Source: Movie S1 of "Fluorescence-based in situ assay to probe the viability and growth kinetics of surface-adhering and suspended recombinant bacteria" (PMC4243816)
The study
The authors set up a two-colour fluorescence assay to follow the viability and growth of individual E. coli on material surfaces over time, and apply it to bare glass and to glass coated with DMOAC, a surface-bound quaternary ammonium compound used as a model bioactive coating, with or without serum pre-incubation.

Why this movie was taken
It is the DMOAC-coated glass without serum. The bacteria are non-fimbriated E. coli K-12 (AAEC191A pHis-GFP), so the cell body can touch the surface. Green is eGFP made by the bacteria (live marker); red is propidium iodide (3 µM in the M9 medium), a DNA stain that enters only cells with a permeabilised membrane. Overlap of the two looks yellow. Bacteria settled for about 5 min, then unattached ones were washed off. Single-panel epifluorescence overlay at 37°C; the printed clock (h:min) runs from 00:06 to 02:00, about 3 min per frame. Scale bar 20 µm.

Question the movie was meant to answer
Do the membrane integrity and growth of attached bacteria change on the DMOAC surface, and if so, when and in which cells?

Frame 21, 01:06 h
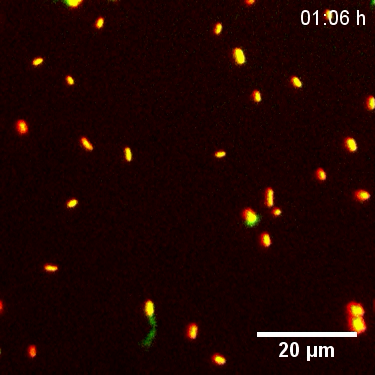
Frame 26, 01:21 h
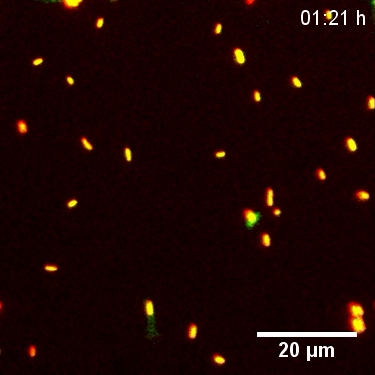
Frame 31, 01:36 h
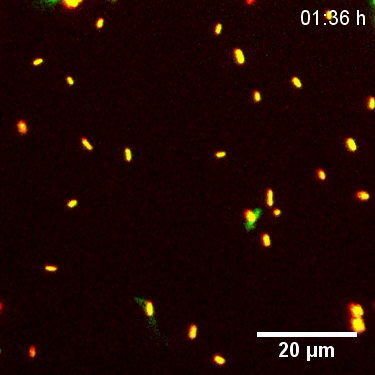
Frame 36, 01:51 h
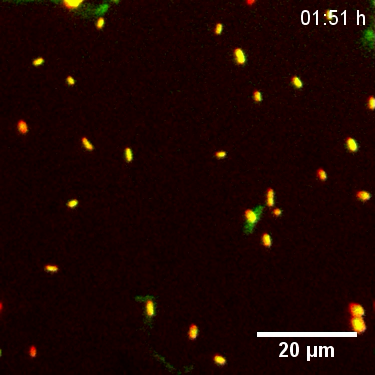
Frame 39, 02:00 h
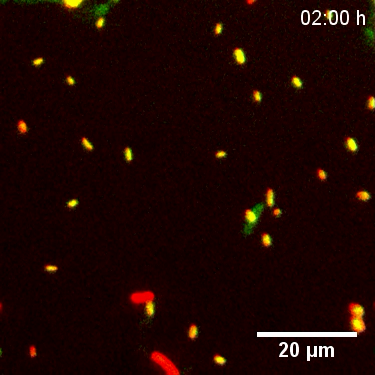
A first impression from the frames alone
Both clear survivors extend on both sides of a dead cell, as if lying across it. Frames: from about 1:33 dye-free eGFP material projects from both ends of the stained anchor. By 1:36 to 1:51 the dye-free cell beside the cluster also extends to both sides of the stained body, first as a V and then nearly straight. A simple end-to-end chain with the dead cell at one end would extend in one direction only. Inference: the live cell, or its chain, may lie over the dead cell and be pinned near its middle, so that the dead cell is a platform separating it from DMOAC. The notes propose a spacer, but the matching two-sided geometry at two sites suggests a specific arrangement. A fold, or a chain with a dead link in its middle, is also possible.

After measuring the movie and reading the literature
Survivors on a killing surface straddle dead neighbours
On glass coated with a contact-killing chemical, two growing groups of E. coli (2 of 25 dead cells tested) stay attached to a dead cell and come to stick out on both sides of it, but one lies about a cell's width off the dead cell's centre and the movie cannot show whether either rests on top.

The coating kills by touch, so any E. coli that keeps growing on it needs explaining. Of 28 stained bodies, 26 had taken up propidium iodide by 00:21, yet a few eGFP-bright, dye-free cells go on beside stained ones. The first reader noted two groups projecting on both sides of a dead cell and inferred that they lie across it.

Whether they lie on top cannot be tested here: there is one focal plane, and saturated cores hide green above the dead bodies. What can be tested is the geometry, and the result is mixed.

The projection is real: 2 of 25 stained bodies have dye-free green in opposite directions and 23 have none. At the lower site, live material hangs from one end from 00:15 to about 01:10; a far-side arm then builds up gradually from about 01:18. So it was not a chain with a dead middle link there. The live part had lengthened from 2.7 to 6.4 um in 51 min.

Against 'across': at the second site both arms pass 0.77 um (SD 0.06, ten frames) to the same side of the dead cell's centre after colour correction. That is about a cell's width, as for a neighbour alongside or on its shoulder. For it: at the lower site the arms line up near the dead cell's axis. In the serum movie live chains bend into V and Y shapes with no dead cells, and E. coli buckling and daughter sliding are described. Growth, buckling and sliding of cells stuck to a corpse is enough to explain what is seen; the mechanism itself is untested.

One sequel deserves attention. In the lower chain, the part beside the anchor stays broad (1.35-2.0 um) and unstained to the end, while the two free arms narrow to about 0.7-1.2 um from 01:42 and turn intensely red at 01:54-01:57 and 02:00. That is 2 of 2 arms of one chain, consistent with dying on landing. It does not carry over to the second site, whose widths are intermediate or unmeasurable and which never stains. An early sharpness reading for the upper arm was not reproduced, so the delay is 12-18 min at best.

The paper says all adherent bacteria died within 30 minutes without measurable growth, and plots that; these survivors are not mentioned. Dead cells shielding later ones is in print as a schematic for nanostructured surfaces, the nearest known work, and for a soluble peptide. What is left as new is two time-lapse examples on a quaternary ammonium coating, after a limited search. Z-resolved imaging, and a survival comparison with and without killed cells, would decide.

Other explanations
1) Live cell over the dead cell, pinned near its middle, dead body as platform (about 20%). For: two-sided at 2 sites, near-coaxial at site 1, broad image near that anchor. Against: 0.77 um offset at site 2; site 1 began end to end; no height data.
2) Chain with a dead middle link (about 5%). Against: no green above the anchor beyond noise in frames 4-21 at site 1. Not excluded at site 2, where early shape is unresolved.
3) A separate drifting cell landed on the far side (about 8%). For: new live material enters at the top and right edges at frames 34-35. Against: gradual build-up at the anchor.
4) Channel offset, blur or eGFP leakage (about 2%). Against: 0 of 23 other dead bodies; arms bend and move.

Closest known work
Nearest: PMC8693530 (opened), a review whose Fig. 3 says dead cells stagnant on nanofeatures 'might prevent subsequent live cells' being inactivated. Same: dead-cell spacer idea. Differs: schematic, nanostructures, no time-lapse. Left as new: a time-lapse of growing cells attached to and straddling killed cells on a quaternary ammonium coating, at 2 sites.
PMC5856753 (opened): polar adhesion of E. coli drives buckling and rapid repositioning of daughters. Same: mechanics. Differs: no killing surface or dead anchor.
PMC2818839 (opened): E. coli daughters slide side by side, depending on the substratum. Differs: both alive.
PMC6298785 (opened): dying E. coli soak up LL37 and spare others. Differs: soluble peptide, not a bound coating.
PMC9616909 (opened): E. coli on benzalkonium-coated glass stick statically and die; no survivors described in the passages read.
PMC6643001, PMC6584650 (opened): nothing on dead-cell platforms in the passages read. PMC5386105 (abstract only): silver-killed bacteria kill live ones, the opposite effect.

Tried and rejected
Green summed over dead bodies as a test for an overlying cell: rejected, saturated, and green also rises in isolated dead cells. Green width across the anchor at site 1: no broadening (7 to 6 px), no support for a cell alongside or on top at mid-height; site 2 broadens 8 to 11 px, to one side. Rod-axis fits at site 2 before frame 25 were unstable. Fixed-line widths: before frame 33 the site 1 upper trace misses the moving arm, and the first estimate that it was already sharp at frames 30-32 (1.05 um) was not reproduced (1.75-1.9 um); the site 2 upper trace misses the arm. Dead-cell widths (1.0-1.4 um) are saturated and not a focus standard. Top-edge survivors are cut by the frame. Bodies at x99 y22 and x269 y197 have neighbouring green on one side only.

